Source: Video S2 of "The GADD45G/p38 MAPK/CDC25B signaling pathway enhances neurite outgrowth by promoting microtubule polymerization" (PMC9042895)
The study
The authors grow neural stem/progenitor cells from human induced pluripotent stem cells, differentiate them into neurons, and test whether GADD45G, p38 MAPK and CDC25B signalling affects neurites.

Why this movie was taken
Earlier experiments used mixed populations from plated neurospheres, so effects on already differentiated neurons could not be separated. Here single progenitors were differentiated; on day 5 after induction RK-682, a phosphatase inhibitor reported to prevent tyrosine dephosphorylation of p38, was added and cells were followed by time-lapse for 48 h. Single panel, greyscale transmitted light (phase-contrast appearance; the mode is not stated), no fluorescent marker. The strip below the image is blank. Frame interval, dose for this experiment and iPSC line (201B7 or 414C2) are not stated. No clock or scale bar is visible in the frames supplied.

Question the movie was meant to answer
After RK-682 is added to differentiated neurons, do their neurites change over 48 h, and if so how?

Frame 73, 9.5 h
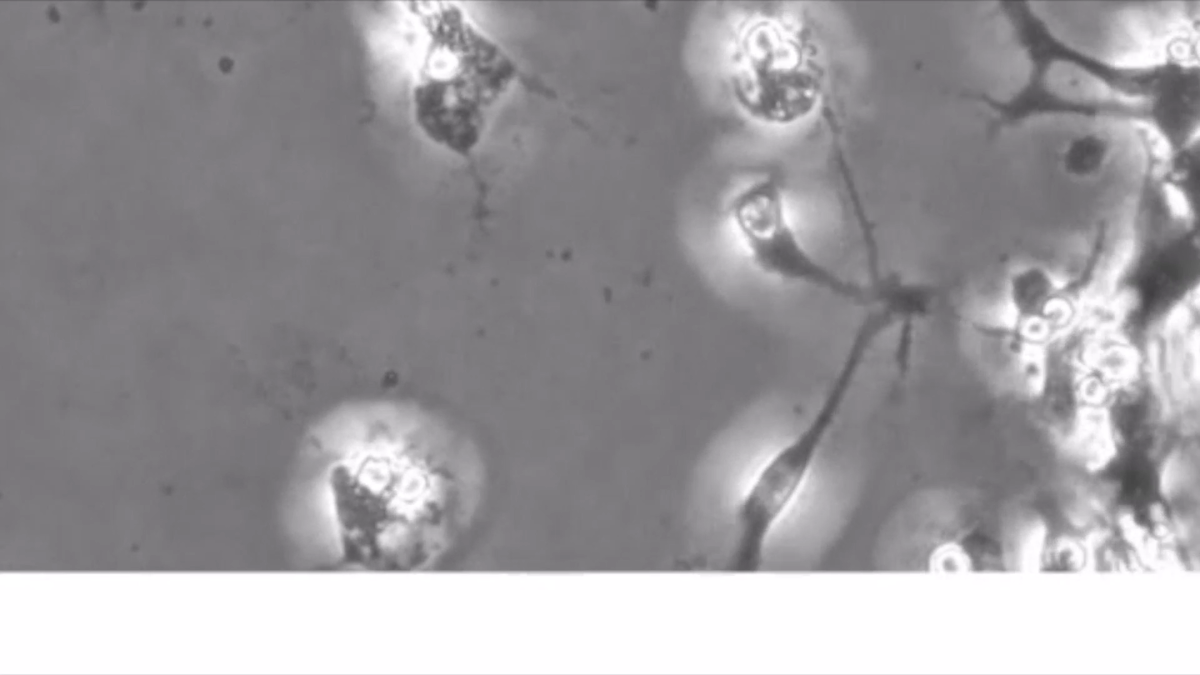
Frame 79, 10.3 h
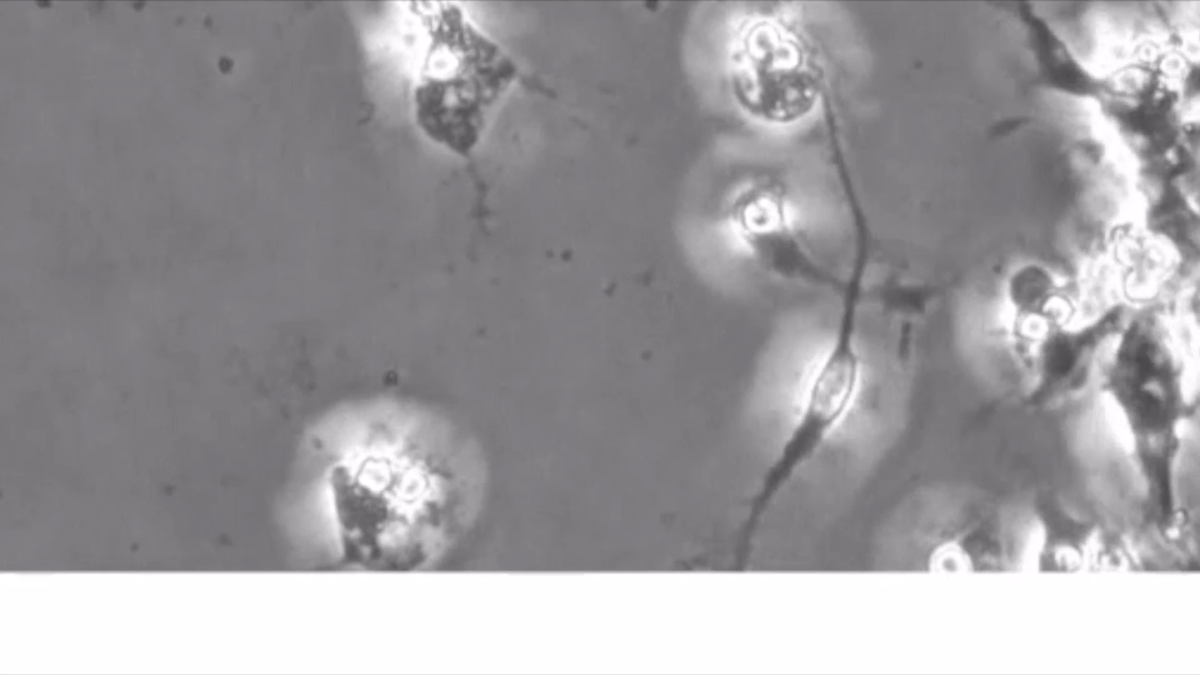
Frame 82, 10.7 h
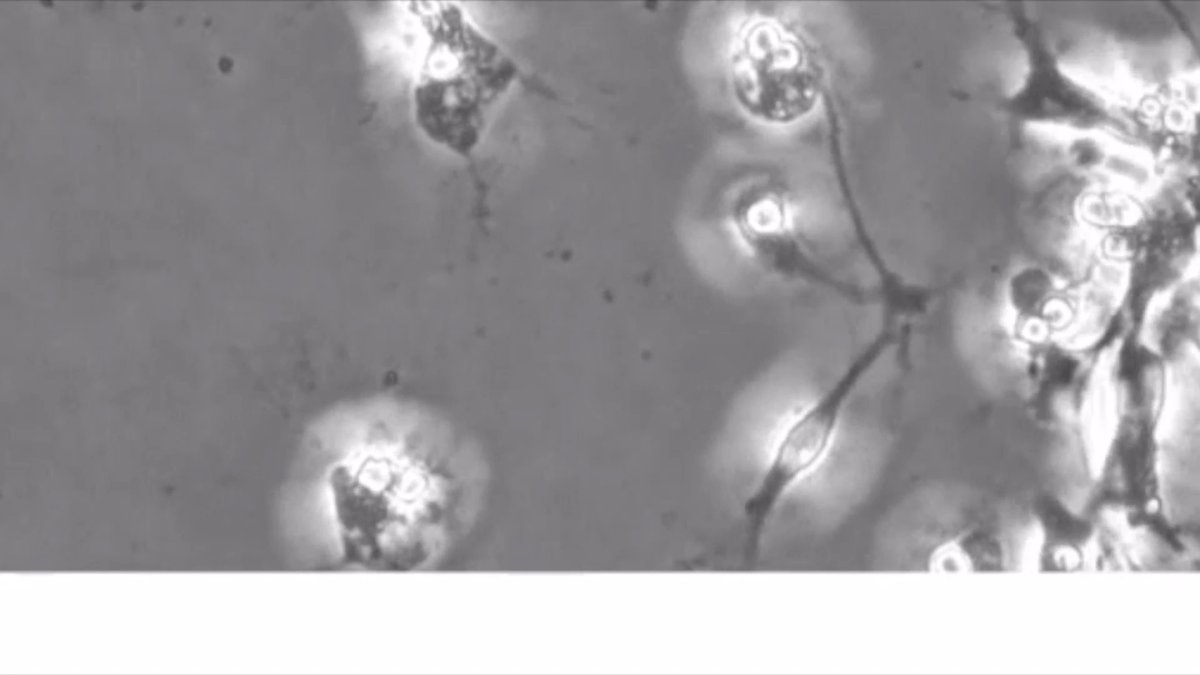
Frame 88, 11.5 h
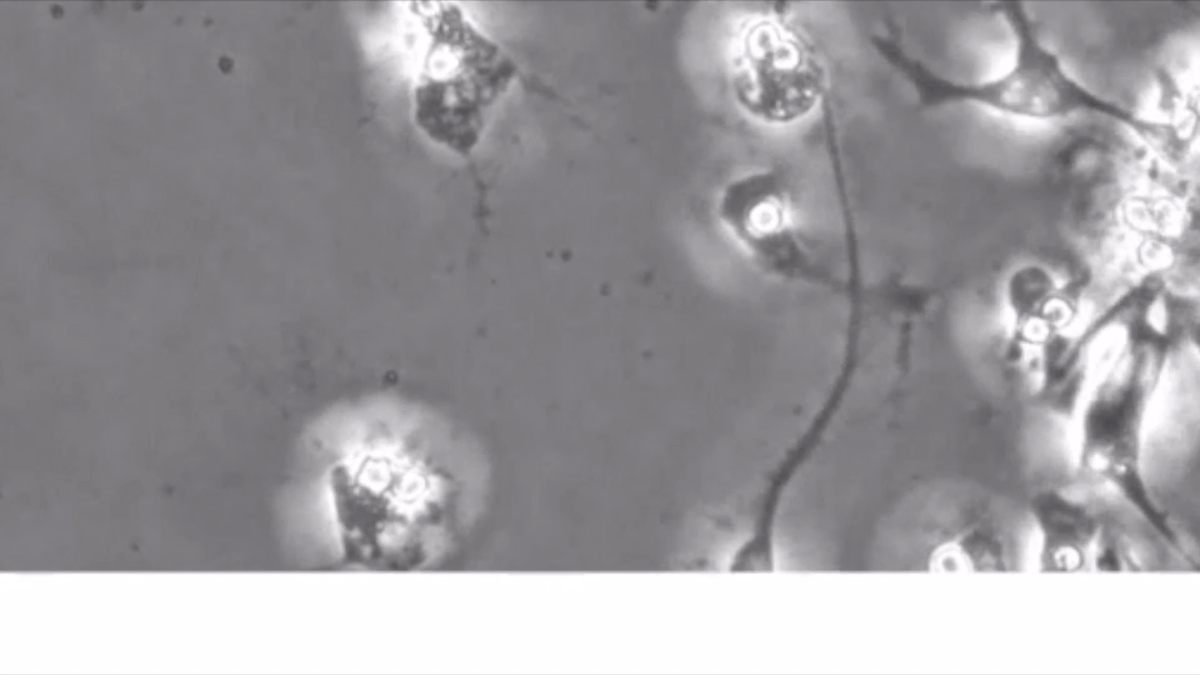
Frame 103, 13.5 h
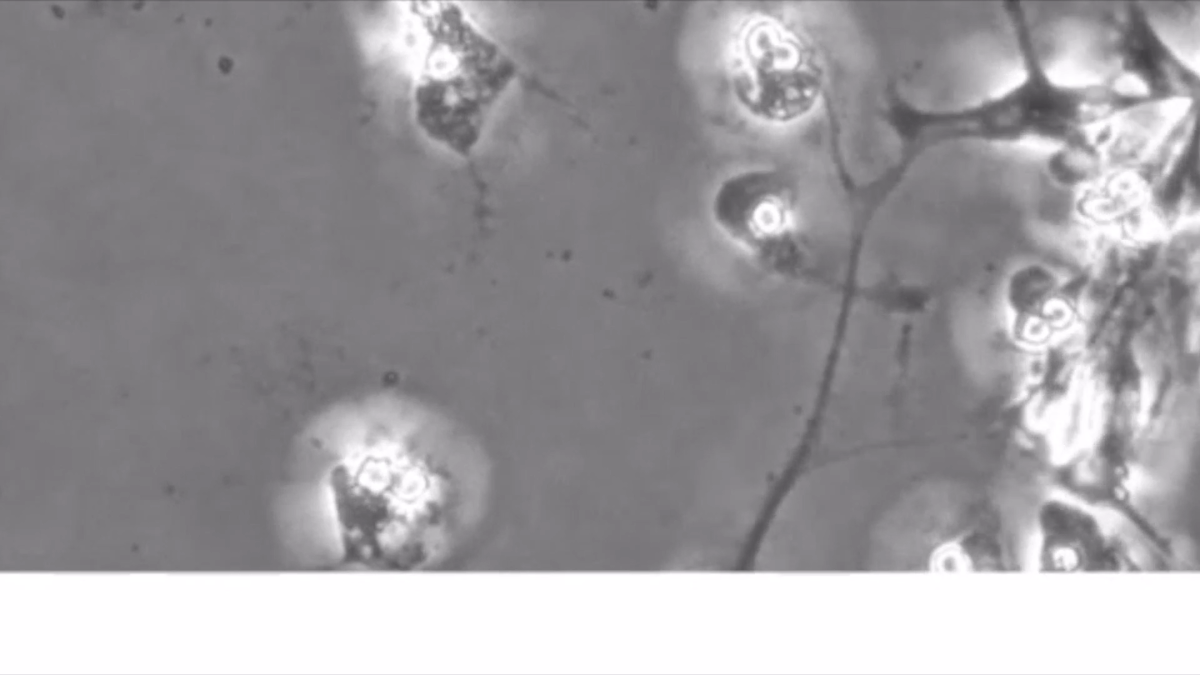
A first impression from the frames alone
A polarized neuron becomes a flattened, vacuole-bearing granular body and stays put for about 38 h, suggesting the isolated granular cells are the same end state. Seen: the curved soma forms one refractile ring at about 9.1 h, contracts around it, then shows a broad dark cap (11.5-17.7 h) and later a paler, granular, spread outline with fine striations at its base near 37-38 h. The ring is still there at 48 h. The granular cells carry similar rings from 0 h, and the short, spiky process of the upper one farther from the cluster hardly changes over 48 h. Established: apoptotic cells usually bleb, fragment or round up and detach. Inference: this may be an adherent, vacuolating, non-fragmenting death, or a surviving but arrested cell. The movie would then catch the moment such a body forms, and the granular 'cells' would be earlier cases. The late spreading slightly weakens the notes' reading of a dead remnant.

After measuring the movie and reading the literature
Neurons die in place, leaving adherent remnants
One neuron in the drug film collapses around a bright ring, swells a dark blister and stays stuck in place as a granular body, and one neuron in the untreated control film ends much the same way, so this is probably ordinary cell death in culture, although no viability test was made.

What is missing comes first: no viability dye, caspase signal or membrane reading exists in these films, so death is inferred. The counts are one clear conversion in the RK-682 film and one in the DMSO film.

The conversion itself is real. A polarized cell with an active process turns patchily refractile at frame 71, carries a compact ring by 83-86, and swells a phase-dark cap that later pales to a granular disc. The ring moves a net 4-6 px and the old growth-cone pad at most 2 px to the end, after one stage jump is removed. The pad's change per image falls from 11-13 grey levels to about 1.2, with background at 0.8, while other neurites keep moving across the cell. The soma is not so still: it keeps changing by 3.3-4.3 grey levels, and its correlation separates before from after only weakly. Decay and passing neurites could explain that, but weak life is not excluded.

The DMSO film decides the drug question. A bipolar cell freezes its neurites at frames 20-23, inflates a dark ball from about frame 32, and ends as a granular adherent body. Its left neurite falls from 7.5 to 0.5-0.9 grey levels, background 0.4-0.7. RK-682 is therefore not needed. The order differs, however: neurite first in DMSO, soma first in RK-682.

I favour ordinary death in place (about 80%) over an arrested living cell (about 15%). The late spreading is best read as the faded cap with neurites crossing its base. That the older granular bodies arose this way is plausible (about 60%) but none of the three measured was seen to form. The ring may be condensed nucleus or vacuole; it is saturated.

The paper's text, as searched, does not discuss death. Figure 5 nonetheless shows both cells before and after. In 5C the ringed cell at the crossing is probably dead, and by eye the long left neurite belongs to the right-hand cells.

Timing is uncertain. Both films jump at frame 149. The control '48 hr' panel matches frame 146, and the RK-682 panel matches the film's end. Either the control panel is early or the films run past 48 h.

The nearest paper opened, PMC10329692, shows neuronal condensation and blebbing, with retraction and possible recovery. What remains new is only the appearance of two cells, so I score this low.

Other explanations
State of the cell (exclusive with death):
1. Living but arrested or vacuolated, about 15%. For: adherent, soma still changing; neuronal lines can recover from blebbing and nuclear condensation. Against: process frozen near background, no regrowth, pale granular soma. The late 'spreading' looks like the faded cap plus crossing neurites.
2. Artefact or overlap, about 5% together. Against: the only jump is frame 149, long after conversion; ring and cap arise inside the soma.

Cause or subtype (not exclusive):
3. RK-682 needed: about 5%. Against: one DMSO cell converts, and granular bodies are present at the first image in both fields. Whether RK-682 changes the rate is untestable with one clear case per film.
4. Secondary necrosis after apoptosis, pyroptosis, necroptosis or 'bubbling' death: phase images at this interval cannot choose.
5. Triggered by a touched neighbour: under 10%. A dark swelling in the cluster became clear at about frames 65-74, near in time, but rings there predate it; one coincidence. It might be a further conversion but is too crowded to count.

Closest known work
Nearest opened: PMC10329692 (passages). Same: neuronal cells followed by light microscopy through shrinkage, nuclear condensation and blebbing. Differs: ethanol-stressed cell lines, neurites retract, and recovery is possible before cytochrome c release. Left as new here: only the particular appearance, a frozen process, one slow dark bleb and a long-lived adherent body, in 2 cells.

PMC4480731 (passages) and PMC5386674 (passages): 'bubbling death'. Same: one bubble per cell, condensed nucleus. Differs: UV/cold shock or overexpression, non-neuronal cells, gas bubble released; here a dark cap that turns granular.

PMC6026021 (passages): live phase and fluorescence imaging of dying human motor neurons, every 6 h. Same: human neurons followed to death. Differs: passages read do not describe this body; not read in full.

PMC7313018 (search result only): RK-682 as heparanase inhibitor in bladder cancer cells; different question.

From general knowledge, not tested here: dead neurons on adhesive coatings often persist as granular remnants. Searches did not return this sequence, but they match titles and abstracts only, so absence means little.

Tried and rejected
RK-682 as a necessary cause: rejected by the DMSO cell. Stage or focus artefact: rejected, only jump is frame 149. Late respreading as life: not supported, though the late dark-area rise (680 to 1154 px) is only explained by crossing neurites by eye. 'Same order in both movies', stated in my first draft: withdrawn, the order differs. Contact-triggered paired death: unresolved and unlikely. Conversion rates per condition: not counted; one clear case per film. Soma correlation as proof of freezing: weak, already 0.90 over 7.9 h before conversion. Ring brightness: saturated. Numerical registration of Fig. 5 panels to frames: not possible; match is visual.

